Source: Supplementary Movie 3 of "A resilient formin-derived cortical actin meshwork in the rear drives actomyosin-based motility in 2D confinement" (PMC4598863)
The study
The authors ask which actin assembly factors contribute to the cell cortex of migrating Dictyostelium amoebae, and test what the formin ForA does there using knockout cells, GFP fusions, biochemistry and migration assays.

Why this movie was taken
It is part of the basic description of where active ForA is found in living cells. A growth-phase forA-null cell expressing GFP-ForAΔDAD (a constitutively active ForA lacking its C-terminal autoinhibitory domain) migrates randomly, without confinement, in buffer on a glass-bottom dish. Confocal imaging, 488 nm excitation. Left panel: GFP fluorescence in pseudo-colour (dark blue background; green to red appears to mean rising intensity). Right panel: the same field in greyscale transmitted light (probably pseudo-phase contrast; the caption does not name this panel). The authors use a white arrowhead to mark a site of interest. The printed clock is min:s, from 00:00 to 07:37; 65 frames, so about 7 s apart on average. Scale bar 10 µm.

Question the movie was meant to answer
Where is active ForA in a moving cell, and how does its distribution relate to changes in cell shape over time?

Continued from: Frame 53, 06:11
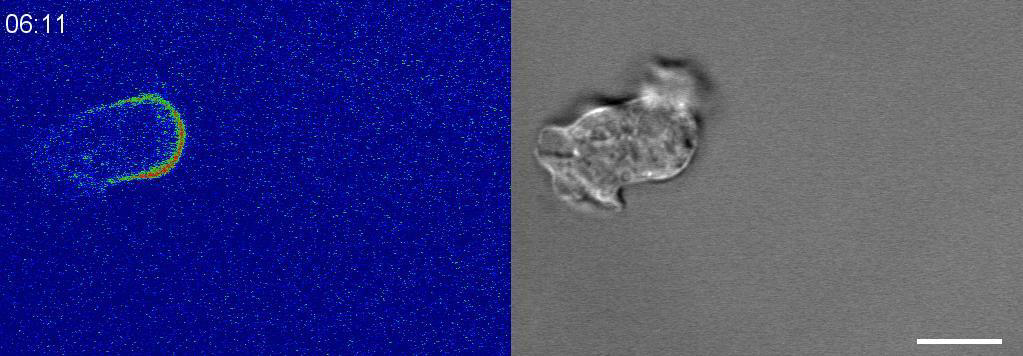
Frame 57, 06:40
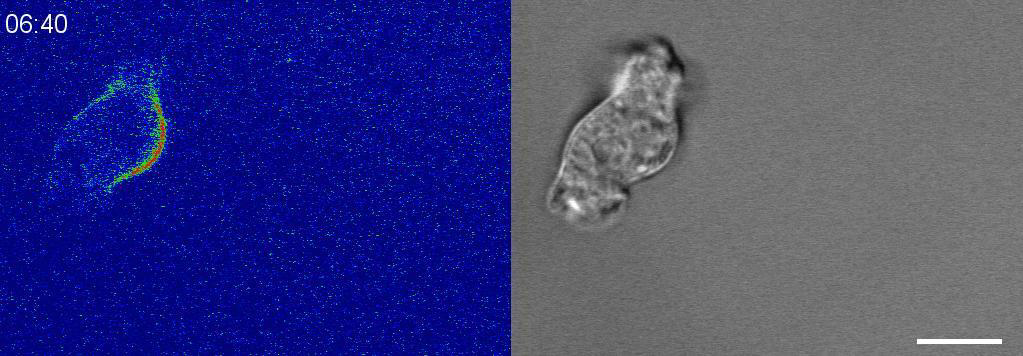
The amoeba abandons the leading part of its front and reorganizes into a cell protruding at two nearly opposite ends, with active ForA on the flanks between them. The extension at the upper rear corner pushes out about 2 µm by 06:26, then sharpens as granular cytoplasm fills it. GFP-ForAΔDAD thickens at its base at 06:18, and the arc opens there by 06:26, leaving scattered signal in the extension. As at 04:24, ForA loss accompanies visible protrusion, probably through local displacement, although entry into focus exaggerates its suddenness.

The merged front I described at 06:11 did not last: its original leading edge draws in about 3 µm, fastest between 06:26 and 06:33, while the lower pseudopod stays ruffled and gains about 1.5 µm. A weak ForA line reaches this newly smoothed side by 06:40, supporting loading as protrusion subsides. The strong arc persists on the former rear, which moves inward about 2 µm and now becomes a flank.

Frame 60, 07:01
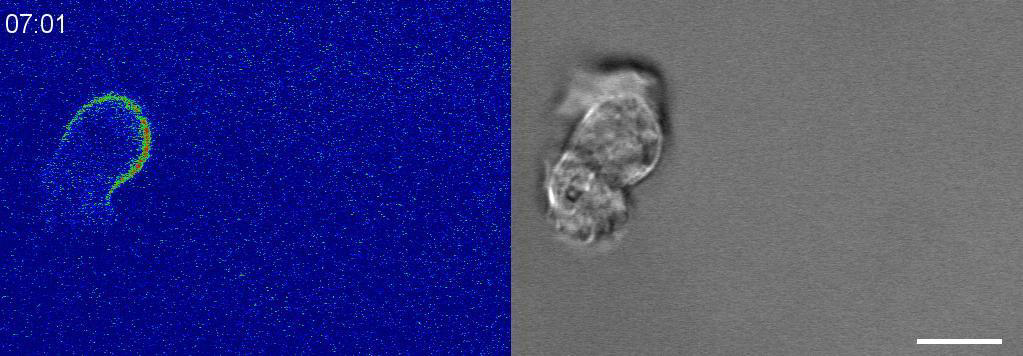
The amoeba gives up its two-ended state again and returns to a single ForA-lined rear. GFP-ForAΔDAD closes across the base of the upper extension by 06:47, first as a hazy line, then as a continuous, rounded arc by 06:54. Over the same steps granular cytoplasm leaves the extension, and its outer edge draws back about 3 µm by 07:01. Sealing thus occurs early in withdrawal, as at 05:21, consistent with ForA helping to stabilize returning cortex. A pale, blurred sheet remains and leans toward the opposite flank, so part of the protrusion probably persists out of plane. The former rear I called a flank at 06:40 is therefore part of the rear cap again.

The opposite end gains about 2 µm and stays ForA-poor. A bright-edged lobe bulges beside it by 06:54, and the strengthened upper ForA arm ends just short of this lobe. A vesicle inside, round at 06:47, deforms and looks smaller by 07:01, perhaps a macropinosome shrinking or leaving focus.

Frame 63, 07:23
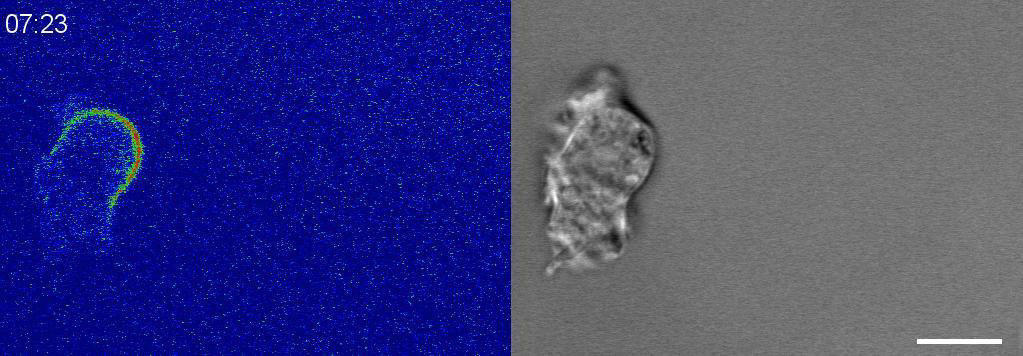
The amoeba re-commits to one axis, with an advancing front opposite the ForA-lined rear. The front gains about 2 µm and ends in a short spike, while the rear cap draws in nearly 2 µm, fastest between 07:09 and 07:16. The deep notch behind the front opens out as granular cytoplasm joins the two parts, probably driven forward by myosin II-based rear contraction.

GFP-ForAΔDAD keeps an unbroken cap, strongest along the smooth retracting side. Its lower arm ends near the shallower notch, leaving the front ForA-poor. The weak upper arm reaches a little farther forward as the bright-edged lobe merges into the flank, although small ruffles persist beside it.

The pale sheet over the rear gathers into a point by 07:16, then into a compact, sharper knob. Scattered GFP appears outside the intact arc there at 07:23, either residual ForA entering focus or the start of another local displacement.

The internal vesicle is round again at 07:09, so its apparent shrinkage at 07:01 was probably a focus effect.

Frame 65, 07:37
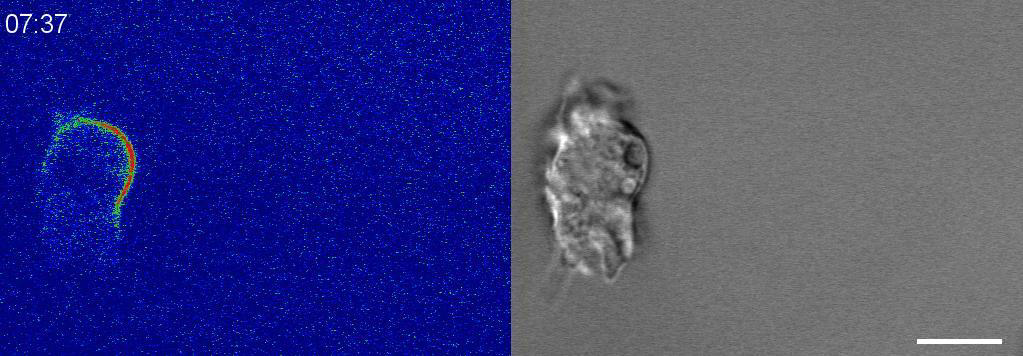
The amoeba ends the movie as it began, with active ForA capping its rear, now as it retracts behind an advancing front. The rear side draws in steadily by about 1 µm and the front body gains about 1.5 µm. The front's spike lengthens by 07:30, then blurs into faint prongs as a pointed fold forms at the other corner.

GFP-ForAΔDAD brightens over a longer stretch of the smooth rear. Its lower arm creeps forward by about 2 µm as the notch flattens, again consistent with loading onto quieting cortex, though focus could add to the brightening. At the upper corner the signal broadens at 07:30, but the arc stays unbroken at 07:37, although a thin strand and curled sheet project there. The scattered GFP at 07:23 therefore did not herald full clearance; ForA-lined cortex can apparently persist beside small or out-of-plane protrusions.

Beside the rear cortex, a dark, irregular space rounds into a clear vacuole nearly 3 µm across, consistent with contractile-vacuole filling.

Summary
A crawling Dictyostelium amoeba must keep one part of its cortex protrusive and the rest quiet enough to retract. Here active ForA marks the quiet part. GFP-ForAΔDAD begins as a crescent on one side (00:00), and the cell then travels roughly 25 µm away from that side. By about 02:08 ForA forms a smooth rear cap, which persists while pseudopods, probably Arp2/3-driven, compete and replace one another at the front (02:08–04:03).

Twice the cell opens a new protrusion within this cap, each time after an out-of-focus projection has appeared beside intact ForA-lined cortex. At 04:24–04:46 ForA clears from the site and remains on the flanks. ForA reseals the rear by 05:21 as the protrusion withdraws from the imaged plane. A second opening at 06:26–06:40 reseals by 06:54, although part of that protrusion persists out of plane. At 07:37 a single cap again retracts behind an advancing front. The persistent cap suggests a rear identity that protrusive signalling can locally and reversibly override; myosin II, which lines the rear of confined wild-type cells in the study's companion movie, probably drives the retraction.

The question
The movie clearly answers where active ForA is in this cell. It lines the rear and adjoining flanks and is weak or absent at pseudopods (02:37, 05:50, 07:37). It answers partly how ForA relates to shape: ForA falls where cortex protrudes (04:17–04:46, 06:18–06:40) and returns as protrusions withdraw (05:07–05:21, 06:40–06:54), while weak flank signal often extends after smoothing.

Cause and effect remain open. In the imaged plane ForA does not fade before the projection appears (04:10–04:17), which leans toward displacement by protrusive signals, but projections begin out of view (04:03, 05:50) and 7 s sampling in one plane cannot order first ForA loss and first bulging. One cell without actin or myosin markers cannot show whether ForA strengthens the cortex.

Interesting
First, opening the molecule lets ForA reach the cortex but does not decide where. Full-length GFP-ForA is cytoplasmic in the study's companion movie, whereas this fusion binds cortex yet still polarizes, so a second, local cue is needed. PI(4,5)P2, reported to be enriched at the rear of migrating cells (PMC9344532), is one candidate. The polarity is certain in this cell, the cue a guess. Truncating the N-terminal region, perturbing phosphoinositides and measuring FRAP, with a membrane marker as control, would test this.

Second, resealing starts before withdrawal ends: weak ForA reaches the still-ruffled tip at 05:07, before the fast retraction by 05:14. ForA may help restore contractile cortex rather than simply follow it. I am moderately confident of the order, but not of the cause. Fast volumetric imaging with myosin II and Arp2/3 markers, plus local optogenetic ForA recruitment, would test it.

Third, clear vacuoles repeatedly appear and vanish beside the ForA-lined rear, as at 03:05 and 04:46. They are plausibly contractile vacuoles, which are known to gather and discharge at the rear of migrating Dictyostelium (PMC9344532). More than one is present at times, focus changes limit confidence, and timing is irregular. Whether ForA-rich cortex helps or hinders discharge is unknown. Imaging dajumin-GFP with red-tagged ForA under altered osmolarity would test this, with forA-null cells as comparison.

